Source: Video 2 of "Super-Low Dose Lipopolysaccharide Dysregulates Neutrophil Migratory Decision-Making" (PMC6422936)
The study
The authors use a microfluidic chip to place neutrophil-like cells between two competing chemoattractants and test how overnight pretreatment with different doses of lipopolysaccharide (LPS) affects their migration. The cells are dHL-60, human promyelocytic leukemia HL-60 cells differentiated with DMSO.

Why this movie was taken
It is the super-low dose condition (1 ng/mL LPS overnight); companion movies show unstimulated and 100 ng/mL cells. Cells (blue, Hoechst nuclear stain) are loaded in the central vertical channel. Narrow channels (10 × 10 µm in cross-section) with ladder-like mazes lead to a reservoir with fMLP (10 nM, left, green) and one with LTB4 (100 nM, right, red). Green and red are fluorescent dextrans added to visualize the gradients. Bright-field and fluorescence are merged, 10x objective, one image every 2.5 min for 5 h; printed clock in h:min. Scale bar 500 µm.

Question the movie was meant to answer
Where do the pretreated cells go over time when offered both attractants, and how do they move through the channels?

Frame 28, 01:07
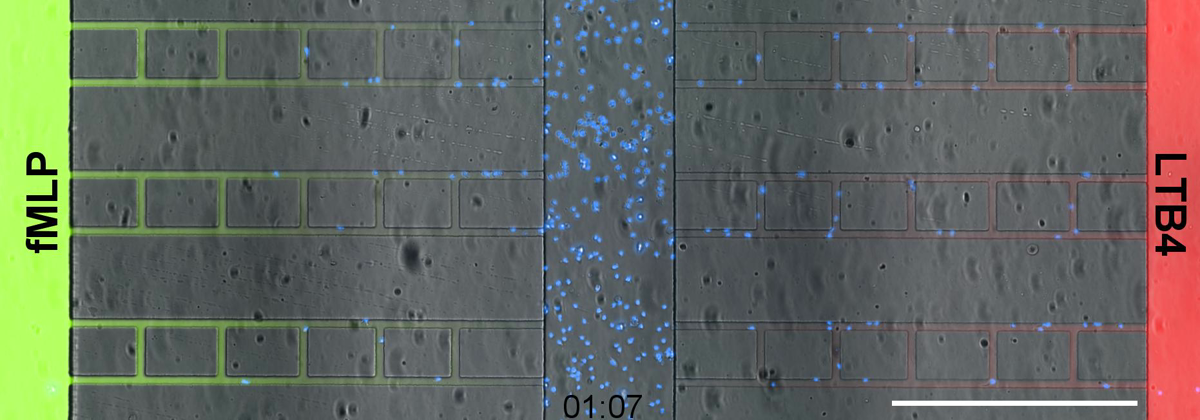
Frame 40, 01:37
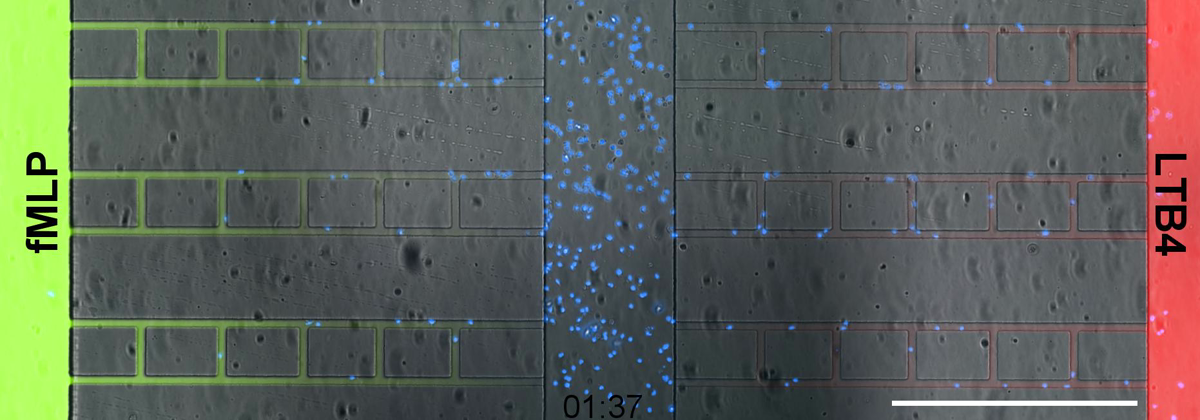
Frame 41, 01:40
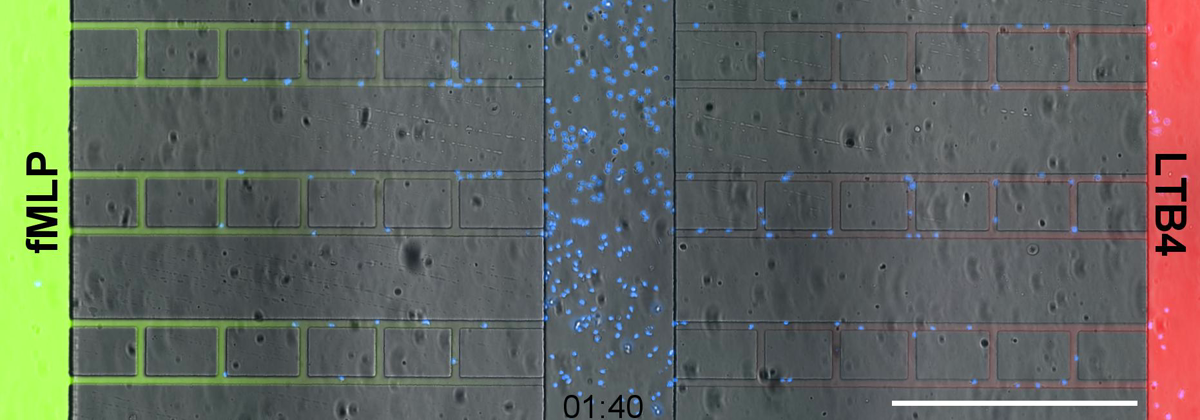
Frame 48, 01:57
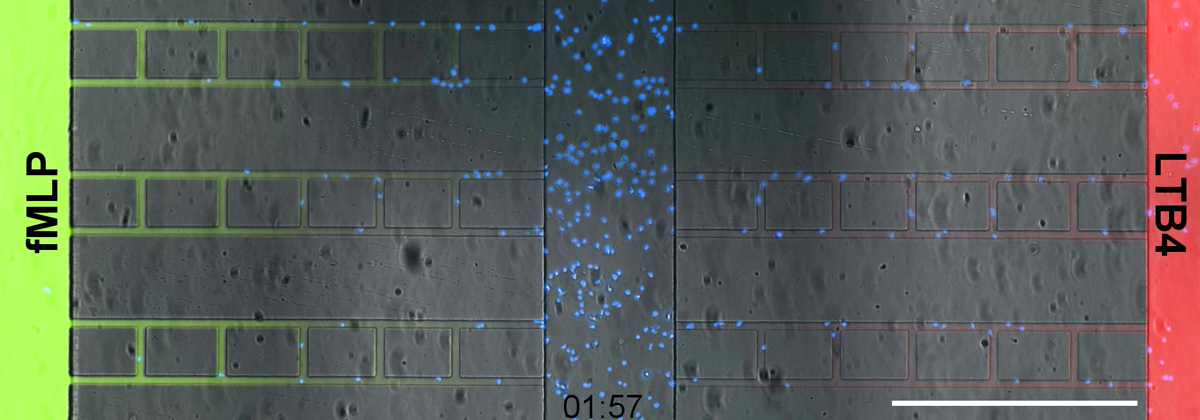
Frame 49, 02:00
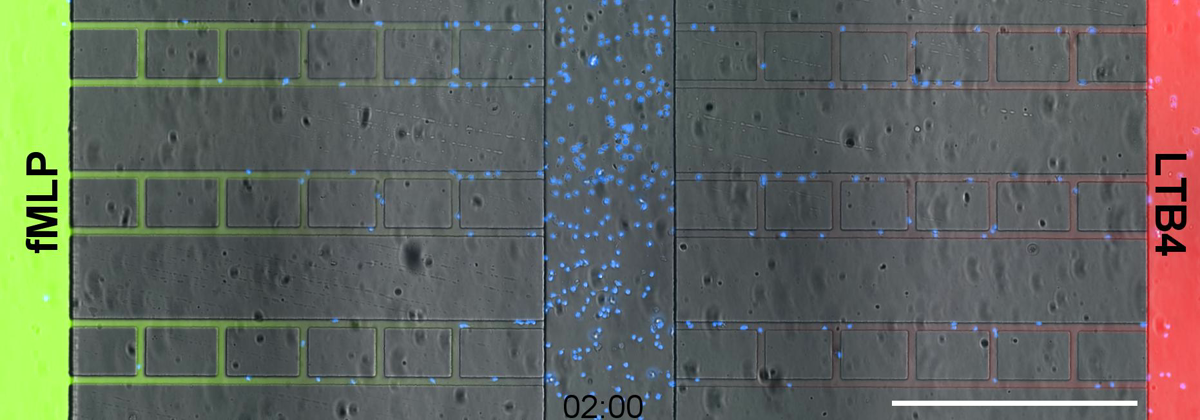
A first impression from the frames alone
Attractant bias shows in journey completion, not in entry. Seen and measured in the notes: ladder occupancy becomes similar on both sides and close to the no-attractant companion, yet the third of the maze nearest LTB4 holds several times more cells than the third nearest fMLP, and most early arrivals are at LTB4. The best fMLP-side cells match the LTB4-side cells in speed (about 20-27 µm/min). Inference: the cue, or LPS pretreatment, may act mainly on how long a cell keeps its polarity rather than on whether it enters or how fast it crawls. Endpoint counts of cells in channels would miss this.

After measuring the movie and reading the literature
White blood cells turn back less toward LTB4
In one movie of neutrophil-like cells given a tiny dose of bacterial toxin, cells crawled equally fast toward both attractants and entered the two sides in fairly similar numbers, but turned back less often per distance on the LTB4 side, where more of them finished the journey.

Why do these LPS-treated neutrophil-like cells end up at LTB4 rather than fMLP: do more enter, crawl faster, or keep going? The direct causal test, swapping entry and movement between sides in a simulation, gave no output, and there is one chip per condition. What follows is association.

The reported pattern is real. From 1:10 to 3:27 the fMLP ladders hold about 40-50 cells and the LTB4 ladders 52-60, yet the third nearest LTB4 holds 14-18 cells against 2-4 nearest fMLP, in 3 of 3 ladder rows; tracked arrivals are 18 against 3. Green glare does not hide cells: the detector finds many beside fMLP in Video 3.

Speed does not explain it here: moving steps have the same median, 10.6 um/min. Turning back differs: 108 outward reversals in 47.8 mm toward LTB4, 126 in 32.7 mm toward fMLP; without attractant the rate is 4.3-4.6 per mm on both sides. The difference holds in each maze third and at three turning thresholds and three linking gates, and long straight LTB4-side runs are visible in kymographs. In the 2 other attractant movies, where more cells reach fMLP, it flips: 0.9 vs 2.9 and 1.3 vs 3.2 per mm.

Several results limit this. Single steps differ little (next step inward 10% vs 13%), and late runs differ little (3.7 vs 4.3 per mm). A hand estimate from constant turning rates gives only a 1.6-fold arrival bias, so reversals may not be the main cause. Entry is not shown to be neutral: the LTB4 side fills earlier (41 vs 24 cells), though gross entry is only 52 vs 40 and the no-attractant chip shows similar side-to-side differences. The likeness to the no-attractant movie is misleading, since that chip held about twice as many central cells; per central cell its ladders are about half as full or less. At 100 ng/mL speed also differs (7.3 vs 4.0 um/min), and the paper reports a small speed difference at 1 ng/mL.

The paper plots arrivals, velocities and oscillating cells by side. Those oscillation counts agree with mine at 0 and 1 ng/mL but not at 100 ng/mL (79 vs 72). It does not express reversals per distance or tie them to destination in the text read. Persistence in mazes and oscillation in opposing gradients are established topics. What is left is a modest new case: a per-distance turning asymmetry that follows the favoured attractant. Polarity lifetime and an LPS cause are untested.

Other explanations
1. More or earlier entry on the LTB4 side. For: early occupancy 41 vs 24; net shallow entry 49 vs 28. Against: gross entry is only 1.2-1.3x, and the left/right difference with no attractant is similar (46 vs 40; early occupancy 29 vs 20); the net difference includes turning back (12 of 40 vs 3 of 52 crossings). Contributes: about 60%; sole cause about 10%.
2. Faster crawling. Against: identical moving-step and run speeds. The paper reports 9.58 vs 8.54 um/min, against my equality but small. Sole cause about 3%. For Video 3 this rival is live (7.27 vs 4.00).
3. Tracking swaps or broken tracks producing false reversals. For: 2.5 min sampling; fast cells are sometimes broken in the kymograph; run and crossing numbers shift with the gate. Against: long straight LTB4-side lines visible directly, sign unchanged in 3 of 3 gates, symmetry in Video 7, opposite sign in Videos 1 and 3. About 7%.
4. Jams in the top fMLP-side ladder. Seen, but the far-third deficit is in 3 of 3 rows. Contributes at most.
5. Chip-specific weak fMLP activity. Green dextran looks strong but does not report fMLP. Cannot be excluded with one movie; about 20% as the reason fMLP is weak here, and it would remove any LPS reading while leaving the run-length difference.

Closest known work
Nearest: PMC6422936 (source, opened): same cells and movies; by-side oscillation counts, velocity and arrivals. Left as new: reversals per distance travelled, their side asymmetry flipping with the favoured attractant, set against entry and speed.
PMC5789854 (opened, passages only): primary neutrophils in 10 x 10 um mazes; LTB4 and fMLF give highly directional 'convergent' movement, persistence and directionality measured along with speed; the passages read show no LPS pretreatment or opposed reservoirs.
PMC3897492 (opened, passages only): neutrophils oscillate in opposing IL-8/LTB4 gradients, and linear velocity showed no trend with gradient; different attractant pair.
PMC5342050, PMC7940759, PMC4422560: abstract openings seen only, not opened (LPS and attractant hierarchy; model of LPS-altered migration on opposing-attractant chips; speed versus directional accuracy). PMC7940759 is the most important unread lead.

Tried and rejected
Faster crawling toward LTB4 (equal); poor detection in green (Video 3 positive case); position or time confounding (stratified); threshold or gate artefact. Not completed: swap simulation and per-ladder reversal rates (no output). Not done: synthetic tracks, replicate chips. Intervals resample track fragments, not chips or ladders, so they are optimistic. The tool-call budget is used up, so no missing test could be run for this revision.

